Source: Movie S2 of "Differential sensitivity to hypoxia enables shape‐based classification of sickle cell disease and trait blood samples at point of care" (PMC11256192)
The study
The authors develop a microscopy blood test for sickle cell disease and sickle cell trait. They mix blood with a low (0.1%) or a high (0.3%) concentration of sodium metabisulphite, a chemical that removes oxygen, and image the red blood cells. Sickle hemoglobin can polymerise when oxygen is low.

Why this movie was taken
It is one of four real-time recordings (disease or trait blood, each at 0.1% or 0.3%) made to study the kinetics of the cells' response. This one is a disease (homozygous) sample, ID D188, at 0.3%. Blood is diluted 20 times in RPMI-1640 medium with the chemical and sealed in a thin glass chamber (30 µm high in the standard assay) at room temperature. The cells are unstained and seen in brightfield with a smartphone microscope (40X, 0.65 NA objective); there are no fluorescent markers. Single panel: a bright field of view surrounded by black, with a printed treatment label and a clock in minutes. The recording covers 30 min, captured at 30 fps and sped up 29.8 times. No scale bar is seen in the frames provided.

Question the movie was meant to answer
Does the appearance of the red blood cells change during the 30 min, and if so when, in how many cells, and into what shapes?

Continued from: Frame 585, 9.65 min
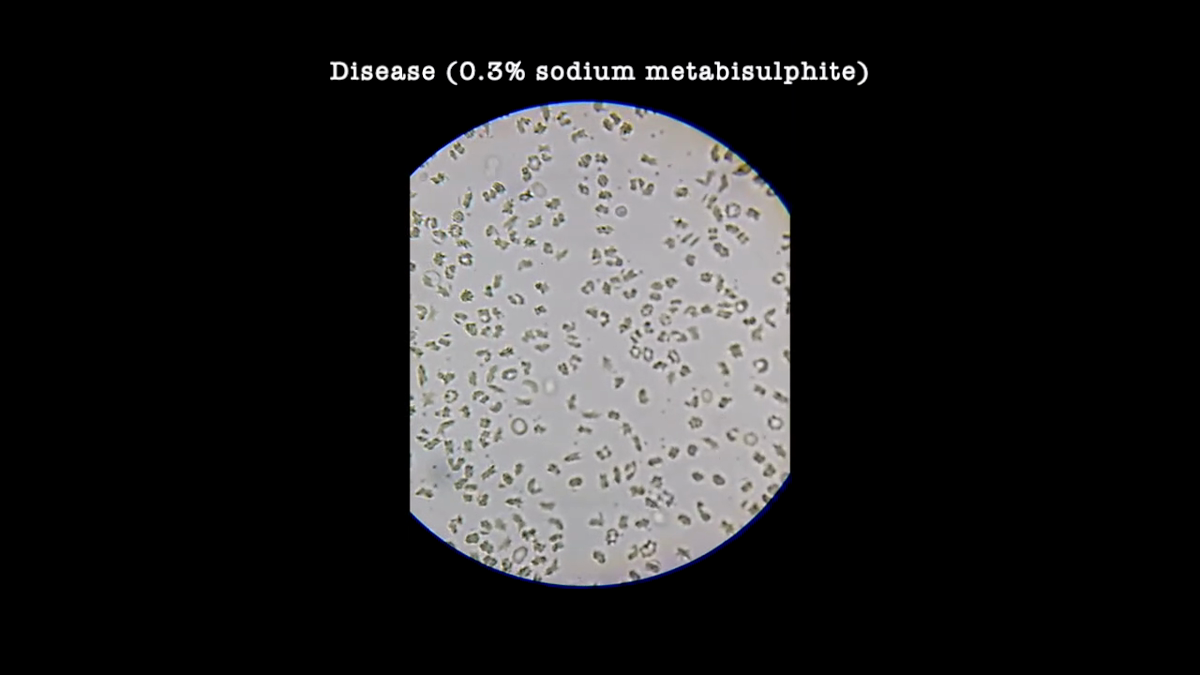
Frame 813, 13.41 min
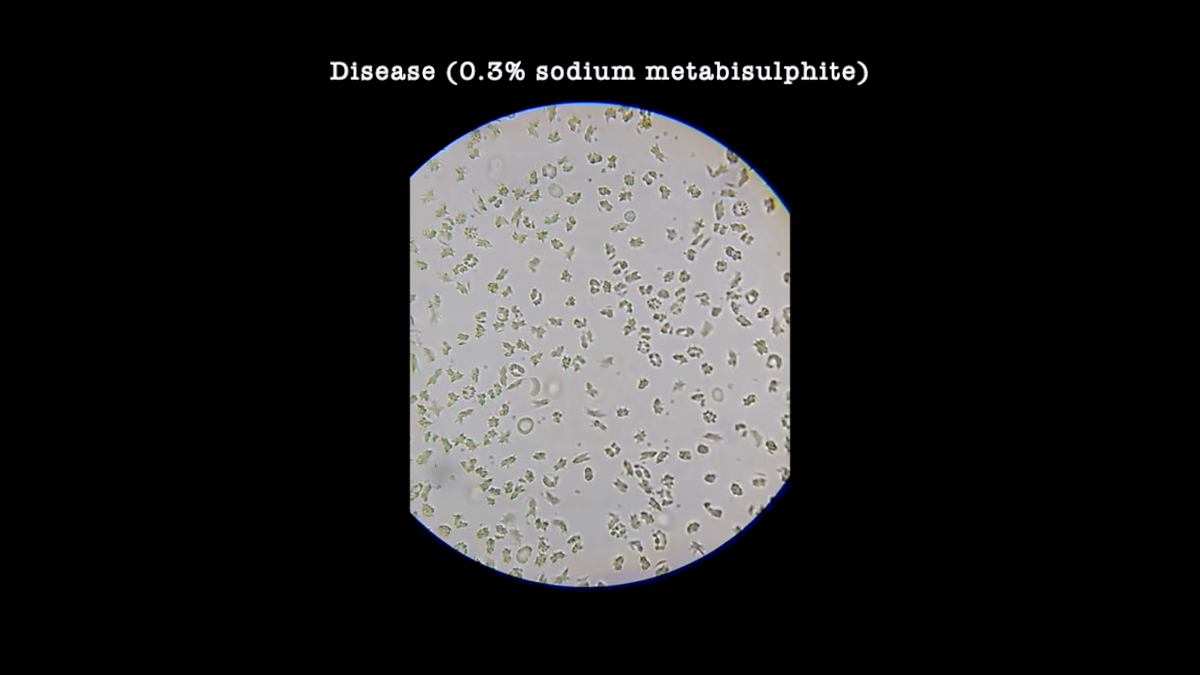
The red cells remain on their plateau, but another pale holdout gives way. The faint ring near the lower right edge keeps a beaded, scalloped rim and a round outline until 12.95 min, is folding by about 13.15 min, and is a narrow, bent body from 13.28 min on. A wait of some 13 min followed by collapse within about 20 s fits late polymer nucleation and rapid fibre growth, probably because its hemoglobin is dilute or rich in fetal hemoglobin. Folding of a partly emptied cell, or a roll onto its edge, could look similar.

Elsewhere, star-like cells show their points again from 10.28 min onward and keep them, supporting blur rather than melting at 9.65 min. Such stable spikes fit membranes held out by rigid fibres, although ordinary crenation could still explain evenly knobbed cells. The large ring below centre, the pale oval to its right and the oval near the lower margin stay smooth, and I see no deformed cell recover its disc.

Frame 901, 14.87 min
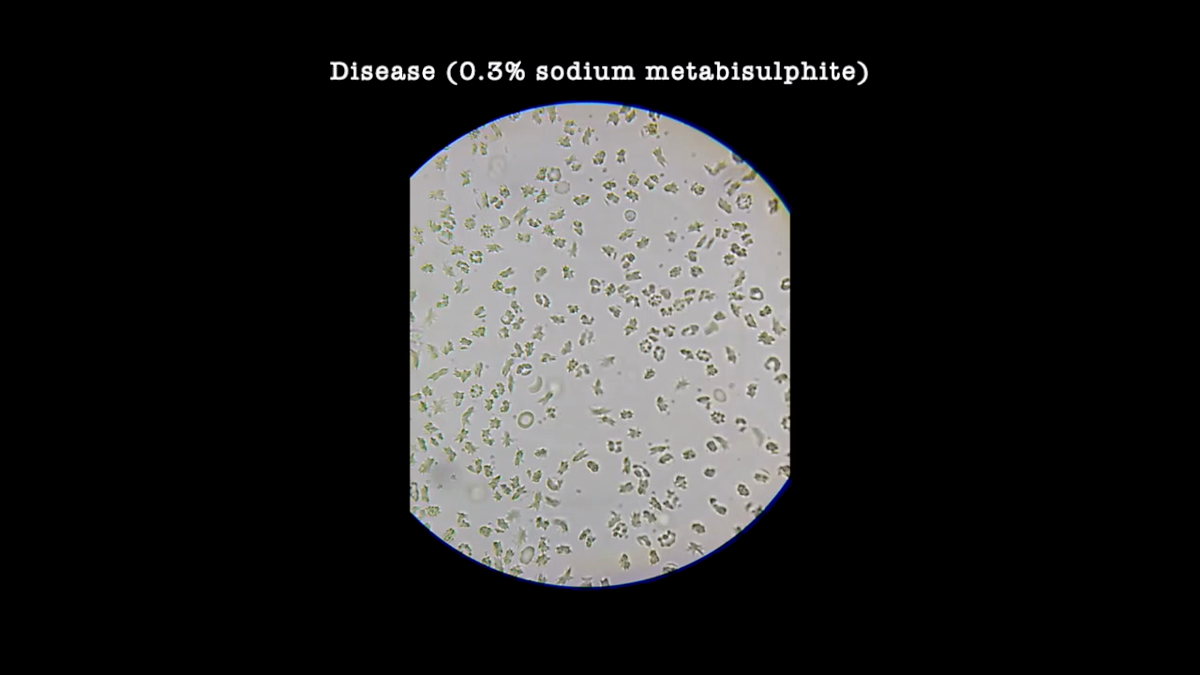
The red cells stay on the plateau: over these 90 s I can identify no new collapse and no deformed cell regaining its disc. Neighbours shift slightly past one another in the fluid, yet the star-like, notched and spindle-shaped cells carry their points with them. That is how cells stiffened by polymer should behave, although outlines alone cannot measure stiffness.

The pale cell near the lower right edge that narrowed late remains a bent, tapered body, as does the earlier crescent left of centre. Their persistence favours a lasting deformation over a brief roll, but a folded, partly emptied cell could also stay that way.

The large ring below centre and the pale ovals remain smooth. With late responders already seen, they may still be waiting to nucleate fibres, or may contain too little polymerisable hemoglobin to deform at all.

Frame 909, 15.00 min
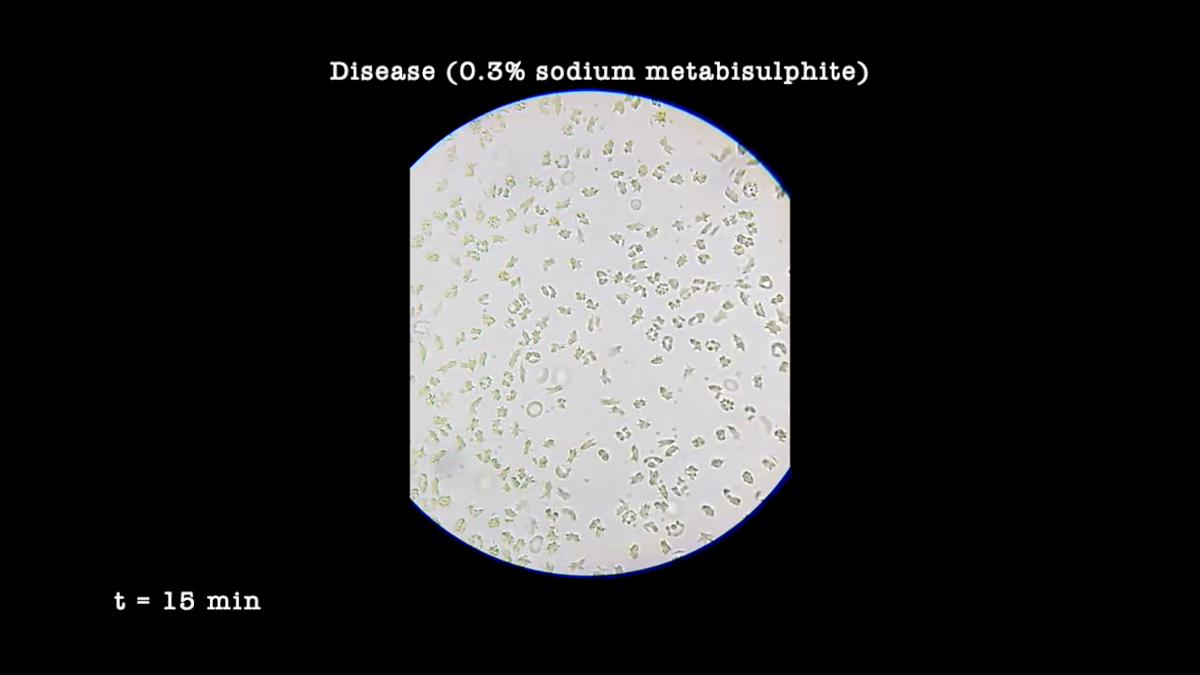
The red cells remain on their plateau at the halfway point of the recording: I can follow no new collapse and no deformed cell returning to a disc over these few seconds. The view blurs for a moment and comes back brighter and slightly shifted, but the same star-like, notched and spindle-shaped cells reappear in the same arrangement. Their paler look is shared by the whole field, so it reflects exposure and focus rather than hemoglobin leaking out or polymer melting.

The large ring below centre, the pale oval to its right and the oval near the lower margin are still smooth. The crescent left of centre and the tapered cell near the lower right edge also stay bent. This interval is too short to say whether the holdouts are slow or unable to sickle; it shows only that the deformed shapes persist, as expected if polymer is maintained in medium that is still low in oxygen.

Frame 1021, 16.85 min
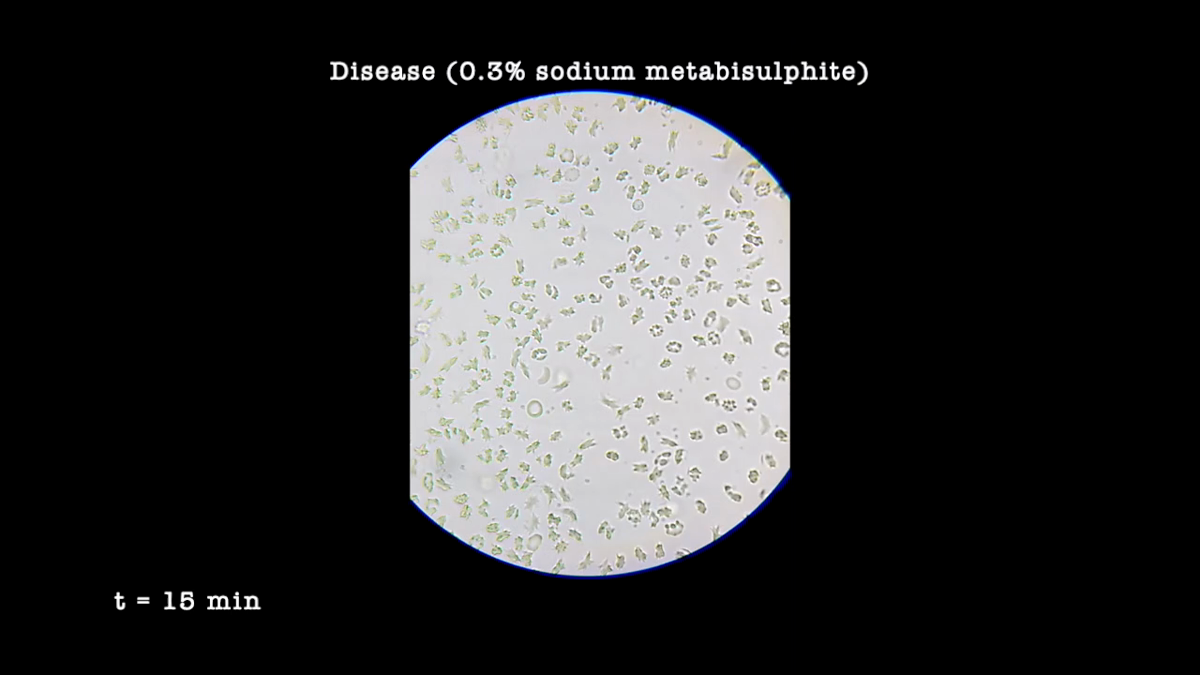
The red cells remain on their plateau: over nearly two minutes I can identify no disc collapsing and no deformed cell rounding up. Neighbours drift and some turn relative to one another, yet star-like, notched and spindle-shaped cells keep their points. This fits fibres persisting inside them while metabisulphite keeps oxygen low.

The holdouts are not all equally smooth. A faint, broad cell near the upper margin has a finely scalloped rim, at the start of this interval as well as the end, so it did not appear here. The pale cell near the lower right edge carried a similar rim for about six minutes before it narrowed, so this could be an early stage of late polymerisation; but mild crenation would look the same, and only a later collapse would favour polymer.

The large ring below centre and the pale oval to its right stay smooth, so they still show no sign of fibres strong enough to distort them.

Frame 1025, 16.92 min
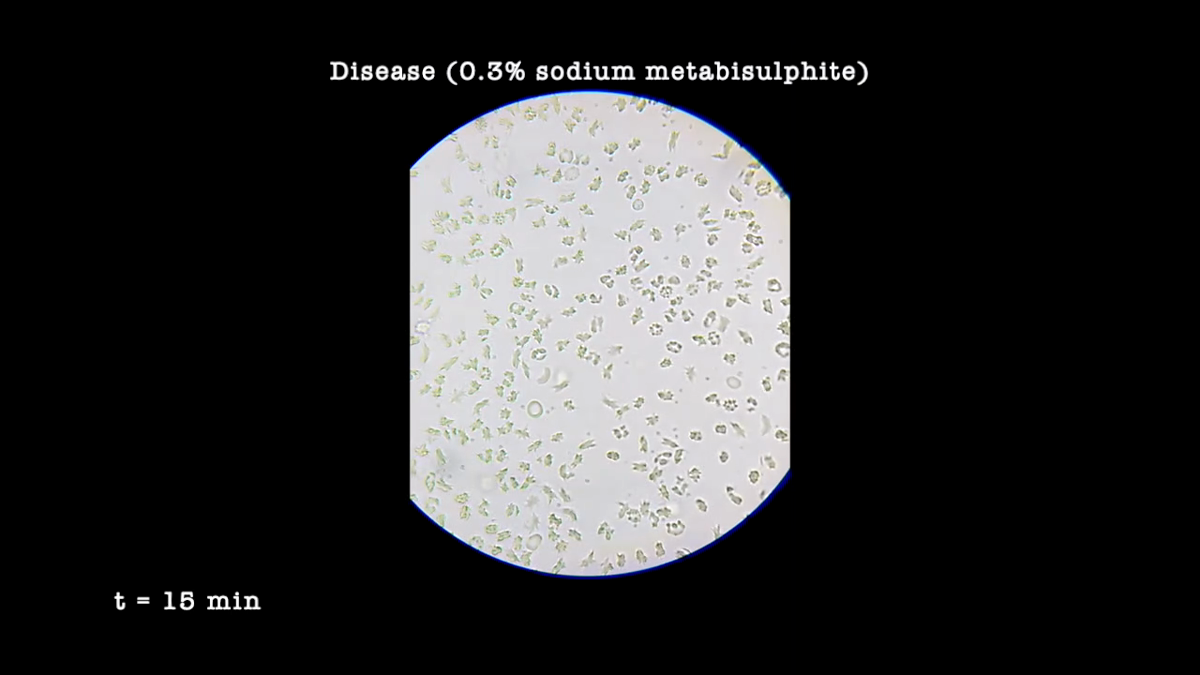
The red cells remain on their plateau: over these four seconds I can follow no disc collapsing and no deformed cell rounding up. Star-like, notched and spindle-shaped cells keep their outlines and spacing, as expected if polymer still holds them in low oxygen, though so short an interval tests only for sudden change.

The faint, broad cell near the upper margin has not narrowed and its fine scallops are still there. They look like a steady feature of its rim rather than a collapse under way, so mild crenation remains at least as likely as early polymer.

The large ring below centre and the pale oval to its right stay smooth, and the crescent left of centre stays bent, so neither the holdouts nor this late responder has changed state.

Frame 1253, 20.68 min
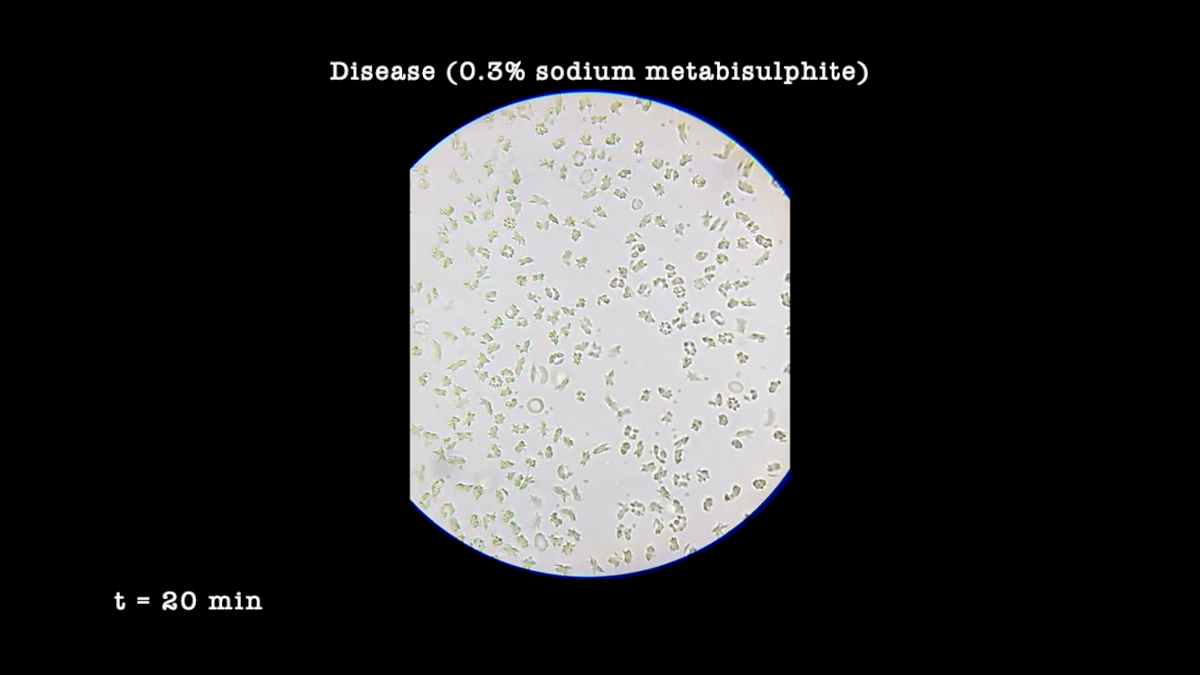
The red cells stay on their plateau for nearly four more minutes: I can identify no new collapse and no deformed cell recovering its disc. Star-like, notched and spindle-shaped cells drift and turn yet keep their points, as expected if polymer persists in medium that is still low in oxygen.

The faint, broad cell near the upper margin still has an uneven rim but has not narrowed. It has now kept that rim for at least as long as the earlier cell near the lower right edge did before narrowing, about six minutes, so mild crenation, or polymer too sparse to fold the cell, looks likelier than imminent collapse.

Several pale cells barely move while darker neighbours slide past by up to a cell's width or more, including the large ring below centre, the pale oval to its right and the bent crescent. They probably adhere to the glass or lie in slower fluid beside it. Adhesion could help keep a weakly polymerised membrane spread, but the crescent shows that staying put does not by itself keep a cell round.

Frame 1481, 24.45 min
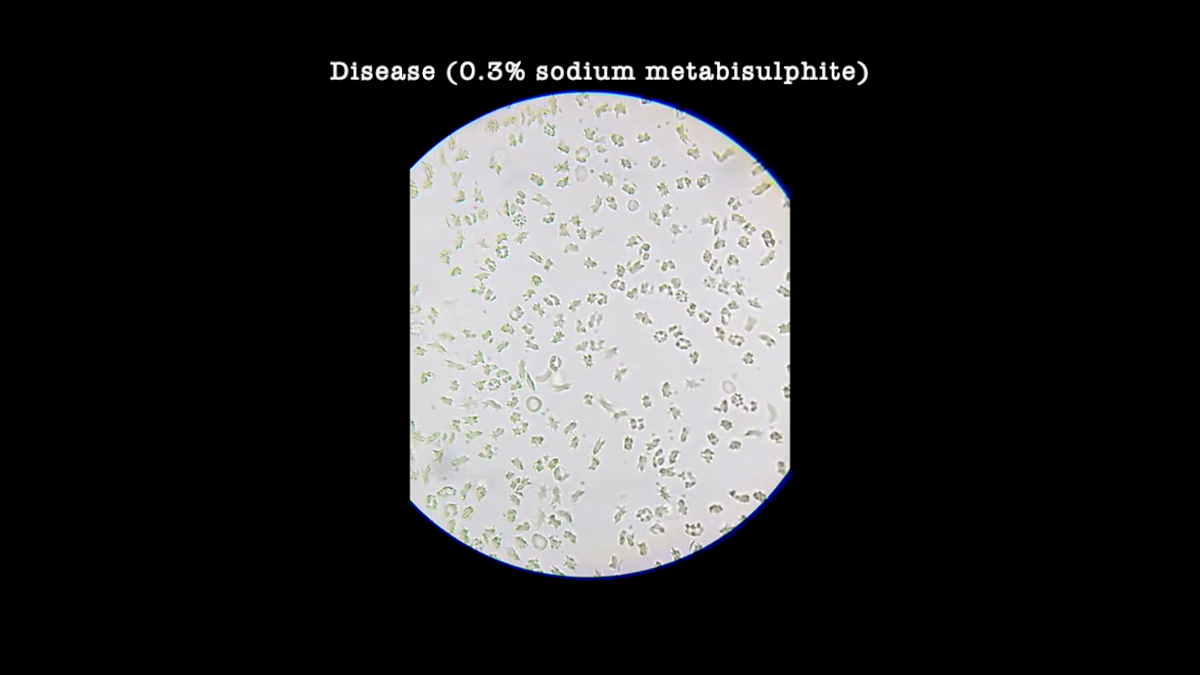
The red cells hold their plateau for almost four more minutes: I can follow no new disc collapsing and no deformed cell rounding up. Darker star-like, notched and spindle-shaped cells keep sliding past the pale ones with their points intact, as expected if polymer persists while metabisulphite keeps oxygen low.

The bent crescent left of centre swings to a new angle by 23.82 min, after a darker neighbour drifts against it, yet stays curved. Turning without unfolding supports a lasting deformation, whether from fibres or from folding of a partly emptied cell. It also weakens my suggestion that this cell is firmly stuck to the glass; it may be only loosely held.

The large ring below centre, the pale oval to its right and the oval near the lower margin remain smooth. The faint, broad cell near the upper margin still has not narrowed, further weakening the case that its scallops foreshadowed collapse. Such long survival favours too little polymerisable hemoglobin over simple delay, but cannot prove it.

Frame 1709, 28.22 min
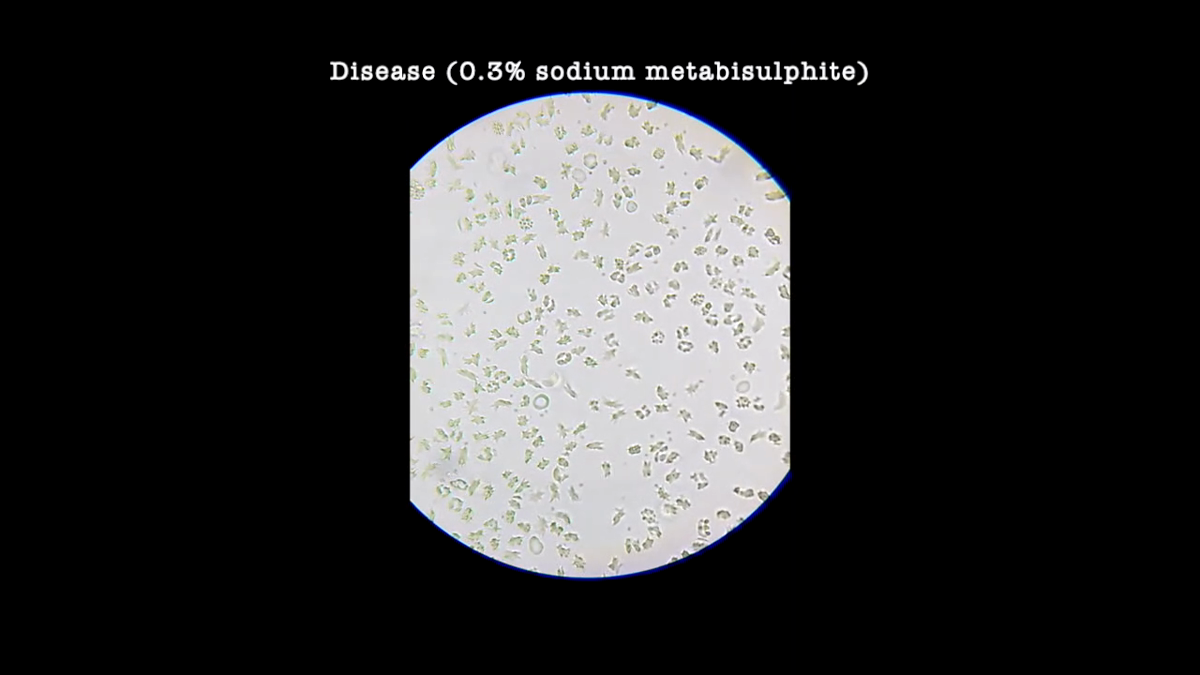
The red cells hold their plateau for almost four more minutes, with the recording nearly over. I can follow no new disc collapsing and no deformed cell rounding up, while star-like, notched and spindle-shaped cells drift and turn with their points intact. Cells that distorted mostly within a few minutes have thus stayed distorted for over twenty, as expected if metabisulphite keeps oxygen too low for polymer to melt.

The large ring below centre and the pale oval to its right remain smooth, yet both have slowly shifted. That corrects my suggestion that these pale cells share firm attachment to the glass, and makes adhesion a weaker explanation for their undistorted shape. They also differ: the ring carries about as much hemoglobin tint in total as its neighbours, spread over a wider disc, so dilute or fetal-rich hemoglobin, or a transfused cell, suits it better than lysis; the oval carries less, and may be partly emptied.

The faint, broad cell near the upper margin still has an uneven rim without narrowing, which again fits mild crenation or sparse polymer. The crescent left of centre keeps turning and stays bent as it slides across a blurred bright spot beside it.

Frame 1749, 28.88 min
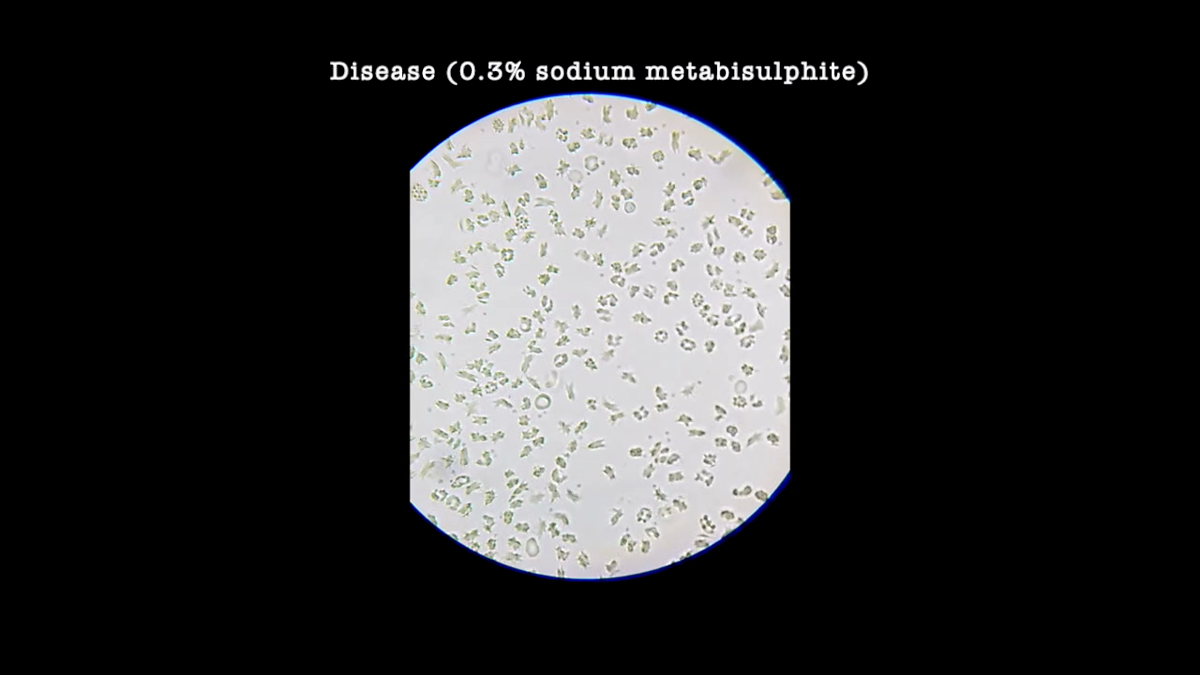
The red cells remain on their plateau: over these 40 s I can follow no disc collapsing and no deformed cell rounding up. Star-like, notched and spindle-shaped cells drift and tilt a little but keep their points and folds, as expected if polymer persists in medium that is still low in oxygen. Stable outlines cannot show whether fibres inside have stopped growing, or only that the membrane has no further room to deform.

The large ring below centre, the pale oval to its right and the oval near the lower margin all stay smooth. The ring's rim looks darker at the end, but outlines change across the field at the same moment, so this is a focus shift rather than hemoglobin gelling inside it. Their survival still fits too little polymerisable hemoglobin. The crescent left of centre stays bent; the light patch against it is the blurred bright spot it is crossing, not a change in the cell.

